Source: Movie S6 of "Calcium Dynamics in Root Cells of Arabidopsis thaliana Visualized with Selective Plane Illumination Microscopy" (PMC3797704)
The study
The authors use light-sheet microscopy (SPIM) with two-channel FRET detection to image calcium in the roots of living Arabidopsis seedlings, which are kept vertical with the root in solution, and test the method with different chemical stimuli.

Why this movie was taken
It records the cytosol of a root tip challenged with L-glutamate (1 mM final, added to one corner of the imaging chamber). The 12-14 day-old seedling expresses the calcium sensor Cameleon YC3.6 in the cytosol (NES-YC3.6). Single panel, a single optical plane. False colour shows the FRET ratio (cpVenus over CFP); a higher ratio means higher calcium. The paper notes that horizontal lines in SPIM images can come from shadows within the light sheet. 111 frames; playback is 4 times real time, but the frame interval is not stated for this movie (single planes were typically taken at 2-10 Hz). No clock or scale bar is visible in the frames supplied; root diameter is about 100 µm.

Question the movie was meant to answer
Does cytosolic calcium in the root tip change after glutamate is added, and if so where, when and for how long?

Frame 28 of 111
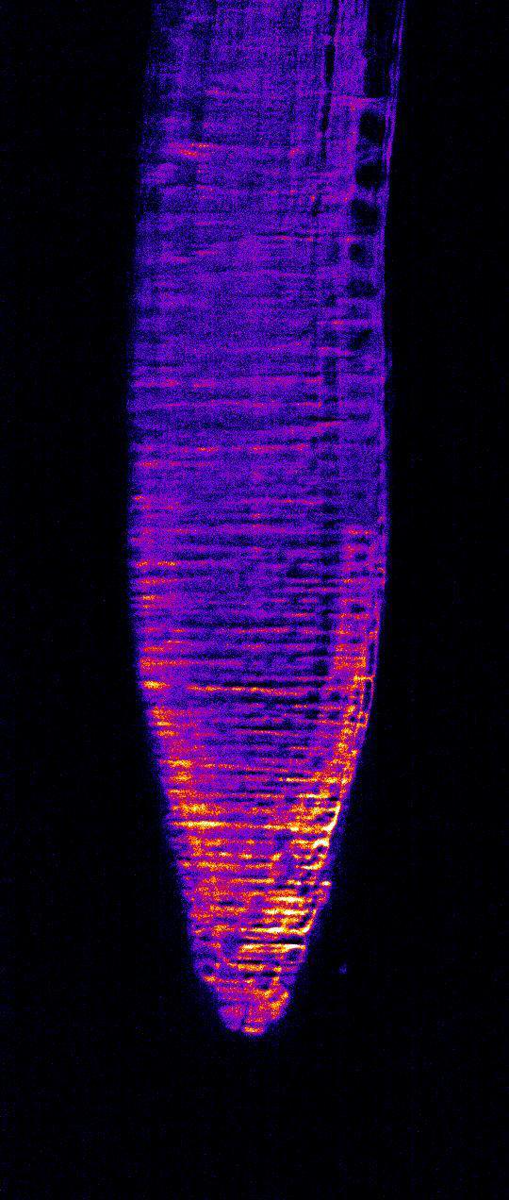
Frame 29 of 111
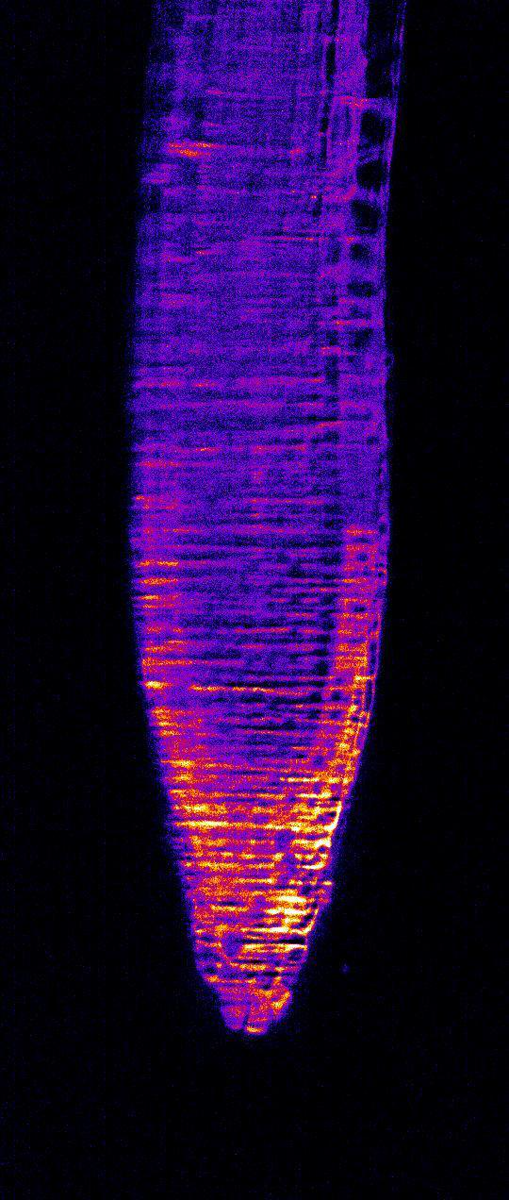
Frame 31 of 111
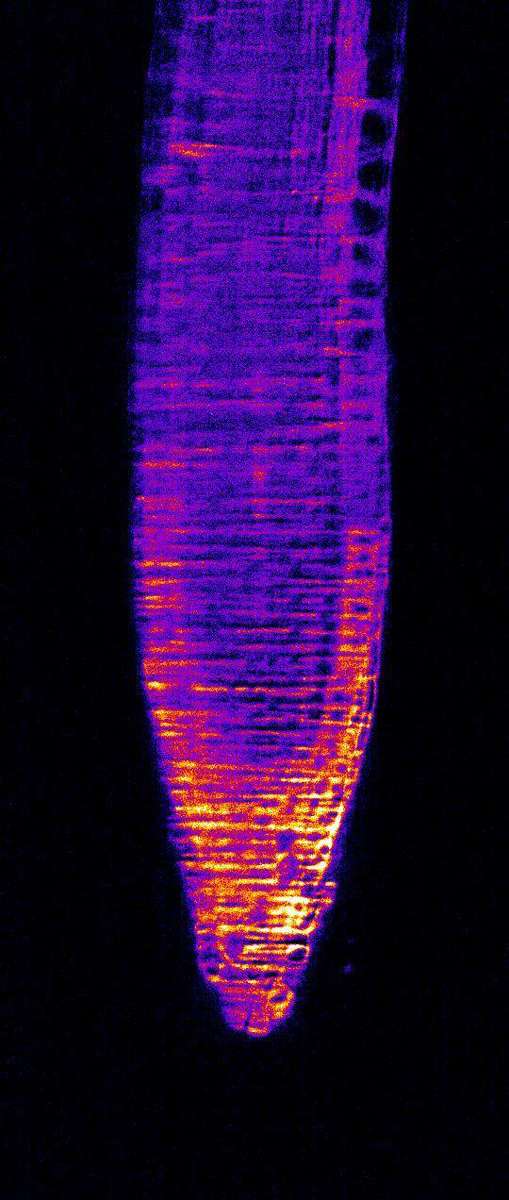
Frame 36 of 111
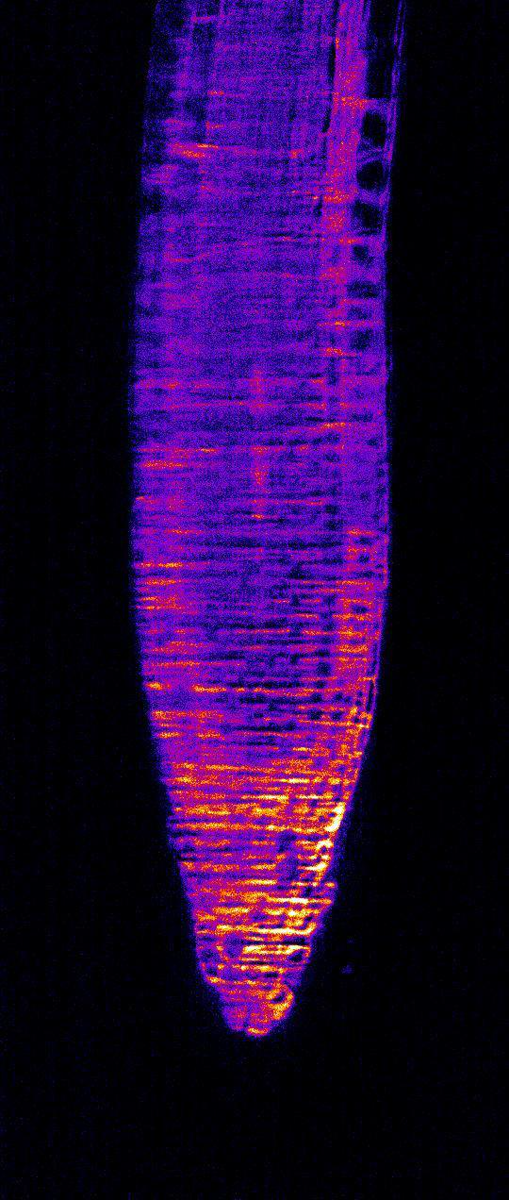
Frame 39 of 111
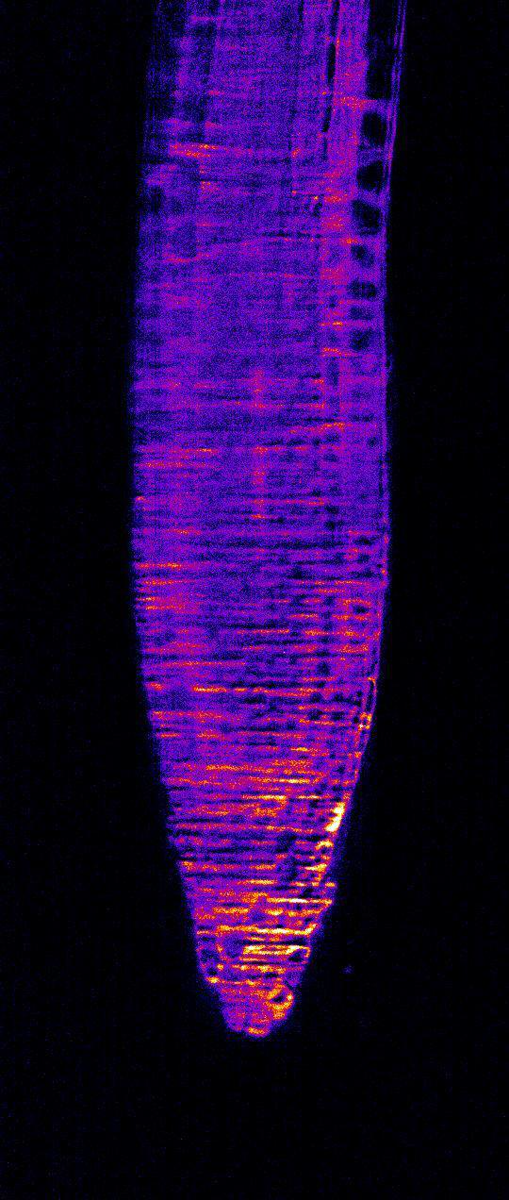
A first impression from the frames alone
Strong calcium response stops at a fixed, square cell boundary that coincides with a standing low-ratio zone. The frames show the high Cameleon ratio in this file ending abruptly at one transverse boundary in frame 28. The boundary stays in place through the peak and fades as the file recovers. The stretch just behind it rises about a frame later and less. The same stretch is also unusually low before the stimulus, including in the blurred frames 15-16, and again after recovery from about frame 46. The edge therefore separates cells that differ at rest as well as in response. Inferred causes are a developmental transition, a change of cell file or layer in the optical plane, or different sensor or channel levels. A travelling front would have moved, and the boundary did not.

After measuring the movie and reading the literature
Root calcium response steps down at one wall
In one Arabidopsis root, the glutamate-triggered calcium response of an outer row of cells drops by about half at one fixed cross-wall, but the strip beyond it also looks smooth and free of clear nuclei, so the optical slice may simply be cutting different cells there.

The cause of this edge cannot be tested from the published movies: there is no z-stack, no wall marker and no separate channels for this root, and only one root shows the plane. What can be tested is whether the edge exists, and it does.

When glutamate reaches the root tip, calcium rises in the outer tissues of both flanks. On the right, the strong response in one outer file, probably epidermis under thin lateral root cap, ends squarely. The half-height stays at y 524-526 px in 12 of 12 frames (28-39), and it is the largest step along the file. It spans only that file, unlike a light-sheet shadow. The rise is 49 units tipward and 21 shootward, 0.7 frame later. The resting difference is real but small, 27 against 23.

Movie S7 is the same root and plane given ATP. The edge lies at the same place, but in peak amplitude it is only the fourth largest step. Its clear sign there is a 3.1-frame delay. The front then continues shootward, so the boundary does not stop calcium spread. This is one root seen with two stimuli, not two replicates.

On checking, I found evidence against part of my first account. The left flank has its own fixed step at y 440-442, in both stimuli, about 84 px farther shootward. There, timing hardly changes and the response roughly scales with the resting level. A stage-related boundary at unequal heights is therefore not excluded. Slower glutamate recovery and later ATP onset toward the shoot are gradual trends on both flanks, so kinetics do not prove two cell programmes.

The best clue to cause is texture. Beyond the right edge the file loses nuclear holes and wall contrast (11.6 to 3.4), while the inner file at the same heights stays sharp (15.3 to 12.3). I infer that the plane cuts different or partly out-of-plane cells there (about 45 %). A true difference between blocks of cells is about 30 %, and haze or sensor level about 15 %; simple scaling of the tipward response fails, but mixtures with neighbouring light do not.

Fig 4A shows the edge at 2 and 7 s without comment or plot; Fig S2 gives only means. The paper already reports that single cells differ, and PMC7503278 that root cell types differ. What is left as new is one square step in one file, unexplained and unreplicated.

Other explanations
1. Physiological difference between two blocks of cells (clone, state or stage), about 30 %. For: square end; with glutamate the rise relative to resting level also falls (about 2-fold to 1-fold, from a check values). A stage-related form gains from the left step at y 440, which is fixed in both stimuli. Against: the two steps lie at different heights (about 84 px apart); at the left one the onset and fall barely change (eATP 38.0 vs 38.2 and 63 vs 62) and rise scales roughly with resting level, so the two are not clearly the same kind. Slower glutamate decay and later eATP rise shootward occur gradually on both flanks, and eATP recovery changes gradually (half-down frame 72 to 61 over y 550-470), so kinetics are not good evidence for two programmes. With eATP the rise relative to resting level is about equal on both sides (51/23, 42/21).

2. Lower sensor level or haze, about 15 %. A scaled copy of the lower trace leaves 24 % (glutamate) and 13 % (eATP) of variance unexplained, so scaling alone fails; mixtures of neighbouring tissue leave 5 %, and with the farther file 0.8 % (glutamate) and 4.4 % (eATP). Haze is not excluded.

3. Shadow stripe, display threshold, drift or splice, about 5 %. One file only; recurs in a second recording.

4. Stalled front, under 5 %. The eATP front crosses.

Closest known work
Nearest opened: PMC3797704 (source), same movie; reports that cells differ in glutamate amplitude and that the signal spreads from the cap to deeper and shootward tissue. What is left as new is only the square, fixed step within one outer file.

PMC7503278 (Krogman 2020, opened at passages): cell-type GCaMP3 lines; glutamate and ATP responses differ among root cell types, and differences from the ubiquitous line are put down to signal from other cells. No step within one file in the passages read.

PMC10286661 (Matthus 2022, opened at passages): apical eATP gives a wave that diminishes sub-apically. No single-file boundary in the passages read.

Seen in search only: PMC4995512 (scattered light in light-sheet images of Arabidopsis root tips); PMC4513926 (PIN2 differs between neighbouring epidermal files, not calcium).

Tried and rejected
Shadow stripe: rejected, step confined to x 340-380. Simple dilution of one response: rejected as sole cause. Stalled front: rejected. My earlier claim of no left-flank edge: withdrawn after a flank-following scan (views); a check had already shown a 27-unit left step with eATP, which I had not reported. My earlier claim of opposite kinetic changes as evidence of two programmes: weakened, because the trends are gradual and present on both flanks. A first edge tracker jumped between walls at y 542 and 578 and was replaced by a half-height measure. One script stopped after printing the across-root profile.

